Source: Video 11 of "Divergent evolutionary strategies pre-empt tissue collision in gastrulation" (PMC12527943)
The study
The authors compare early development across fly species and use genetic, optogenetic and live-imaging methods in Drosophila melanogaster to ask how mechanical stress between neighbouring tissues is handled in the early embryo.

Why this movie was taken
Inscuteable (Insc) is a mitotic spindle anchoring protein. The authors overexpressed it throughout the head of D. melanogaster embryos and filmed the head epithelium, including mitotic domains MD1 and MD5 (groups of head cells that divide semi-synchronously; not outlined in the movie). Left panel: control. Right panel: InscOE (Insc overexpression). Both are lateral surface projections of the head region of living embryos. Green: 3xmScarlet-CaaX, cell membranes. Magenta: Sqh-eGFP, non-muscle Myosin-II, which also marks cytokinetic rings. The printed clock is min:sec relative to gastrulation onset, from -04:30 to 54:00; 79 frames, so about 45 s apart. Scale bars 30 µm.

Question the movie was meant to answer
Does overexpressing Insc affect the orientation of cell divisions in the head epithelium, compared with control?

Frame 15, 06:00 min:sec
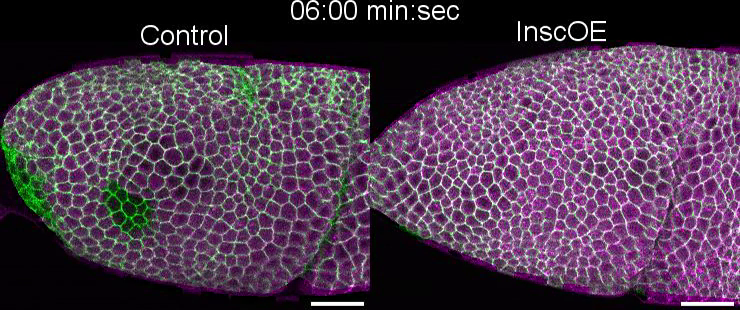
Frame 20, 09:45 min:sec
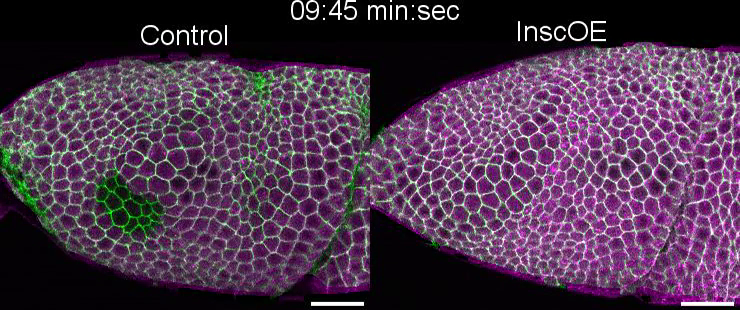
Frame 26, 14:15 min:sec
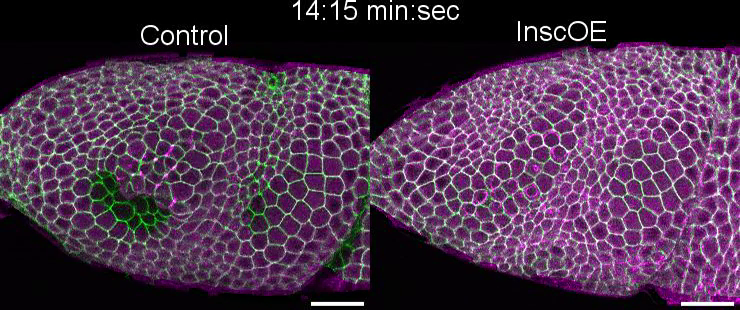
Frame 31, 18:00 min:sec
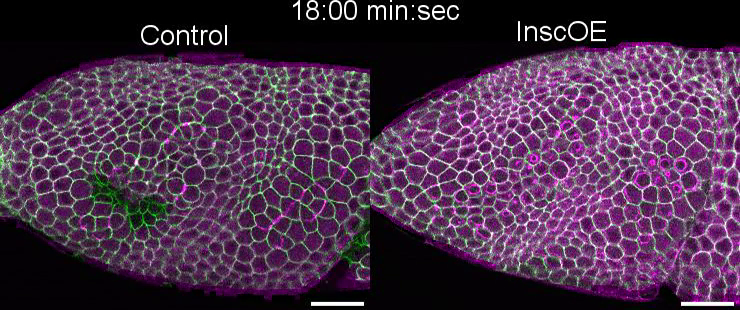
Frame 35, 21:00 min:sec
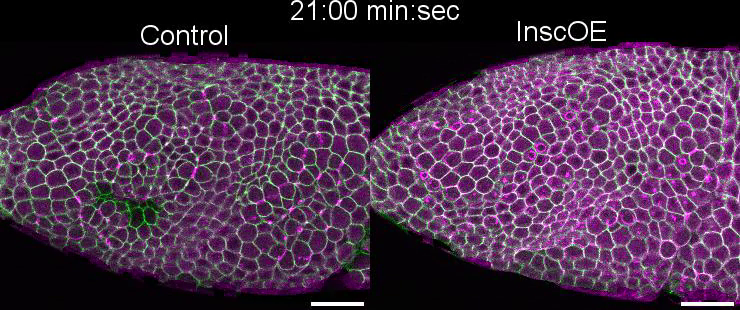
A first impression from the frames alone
A broken dorsoventral stripe of CaaX-rich cells appears between the two swelling domains, ahead of the cephalic furrow. Seen: a dorsal CaaX-rich cluster, present from about 00:00, is joined by a second mid-lateral cluster around 08:15-13:30. Together they form a discontinuous line roughly parallel to the furrow, in the band of small cells squeezed between the two widening patches. The dorsal outline looks slightly dented at the cluster around 12:00. The stripe fades by about 18:00, as cytokinesis proceeds. The matching InscOE band is crowded but shows no such stripe. Inference: converging mitotic swelling may push the band below the surface, giving a second, unprogrammed fold site. The notes do not follow this structure. Depth sampling or signal difference is a strong alternative, and since the stripe forms before division, its absence in InscOE may be embryo-to-embryo variation.

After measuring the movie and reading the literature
A shallow dip, not a second furrow
In one control fly embryo, two spots between swelling groups of head cells lose their myosin signal for a few minutes; one probably dips slightly below the surface, like the small wild-type head folds that a companion paper already counted.

The test that would decide this, a z-reslice through the spots in this embryo, cannot be run, because only flattened projections are supplied. Neither can mitosis be removed from this movie. The cause is therefore untested.

The first reader saw a broken stripe of membrane-rich cells between the two swelling head domains and suspected a second fold site. In this one control embryo the pixels show two spots. The dorsal spot is present at gastrulation onset, strengthens until about 12 min and is gone by 16.5, moving about 29 um backwards. The mid-lateral spot is much weaker, rises from about 10.5 min, peaks at 13.5 and fades by 18. The colour is mainly lost myosin: about 30% lower at the mid-lateral spot with CaaX barely changed, halved at the dorsal spot with CaaX about 20% higher. The mid-lateral spot extends into large swelling cells, so it is not confined to the squeezed band.

Missing myosin has a simple reading. The authors projected CaaX as a single layer and myosin as a thicker, differently offset layer from a smoothed height map. Tissue leaving the reference surface can lose one channel. The control furrow shows the same colour, though only from about 7 min, and known folds are dark voids in the eve1KO myosin movie. At the dorsal spot the outline dips 2.6-4.0 um from 7.5 to 16.5 min and recovers. Against this, the colour precedes the dip by about 6 min, an unconstrained search puts the deepest point up to 17 px away, and the projection rim dips too. A shallow passing depression is thus probable dorsally and only possible mid-laterally.

Mitotic compression fits the timing of the mid-lateral spot but not the onset of the dorsal one. The InscOE comparison fails, because its own furrow lacks the signature.

Of four other control panels, one showed sunken dorsal head areas ahead of an intact furrow; three did not. The Fig. 6a control also lacks the stripe. No other opened movie, of five, shows a discrete stripe.

The source paper reports head bucklings, including between MD1 and MD5, in embryos without a furrow. Its companion counted small ectopic folds beside an intact furrow in 28 of 36 wild-type embryos, 42.9% with anterior ones, and in mutants attributed folds to cells compressed by mitotic domains. The most economical reading is a mild example of that known variability, sharpened by the display.

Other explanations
1. Projection or height-map error without inward displacement, about 25% (dorsal), 45% (mid-lateral). FOR: different offsets per channel; the anterior pole shows the same colour already at -04:30; colour precedes the dent; the rim dips too. AGAINST: the dorsal outline dip, later than the colour but growing and recovering with it.
2. A programmed early dorsal head fold or constriction (dorsal spot only; compatible with the main account), about 30%. FOR: present at 00:00; the paper mentions an 'anterior dorsal fold' in InscOE + btd RNAi. AGAINST: no myosin enrichment visible, though the projection could hide it; absent from 3 of 4 other control panels.
3. Real local loss of myosin or gain of CaaX by cell type, under 10%. AGAINST: the mid-lateral spot crosses the border of small and swelling cells, fades within minutes, and CaaX there is barely raised. FOR: dorsal CaaX is about 20% up.
4. Effect of Insc: not testable here.

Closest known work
PMC12527948 (companion, opened, passages) is nearest. Same: 28 of 36 wild-type embryos (77.8%) form a small ectopic fold beside an intact furrow, 42.9% with one anterior to it; in mutants, folds form between or adjacent to mitotic domains, and mitotic expansion compresses adjacent non-dividing cells, which fold first. Differs: the passages read do not place the wild-type anterior folds between MD1 and MD5, nor describe a dorsal spot at gastrulation onset. Left as new: only the early onset of the dorsal spot, in 1 embryo.
PMC12527943 (source, opened): same class of buckling, in embryos without a furrow.
PMC9262390 and PMC11165716 (search hits, not opened): division orientation.

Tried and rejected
A free search for the deepest outline dent gave positions 7-17 px away from the spot; replaced by a local chord at the tracked spot, which cannot itself prove co-location. InscOE against control rejected because the positive control (its furrow) fails. Sham reslices: the apical surface stays against the envelope and only basal bulges are seen, which speaks against an inward fold at that level in that embryo. Searches for a named wild-type anterior dorsal head fold found none.

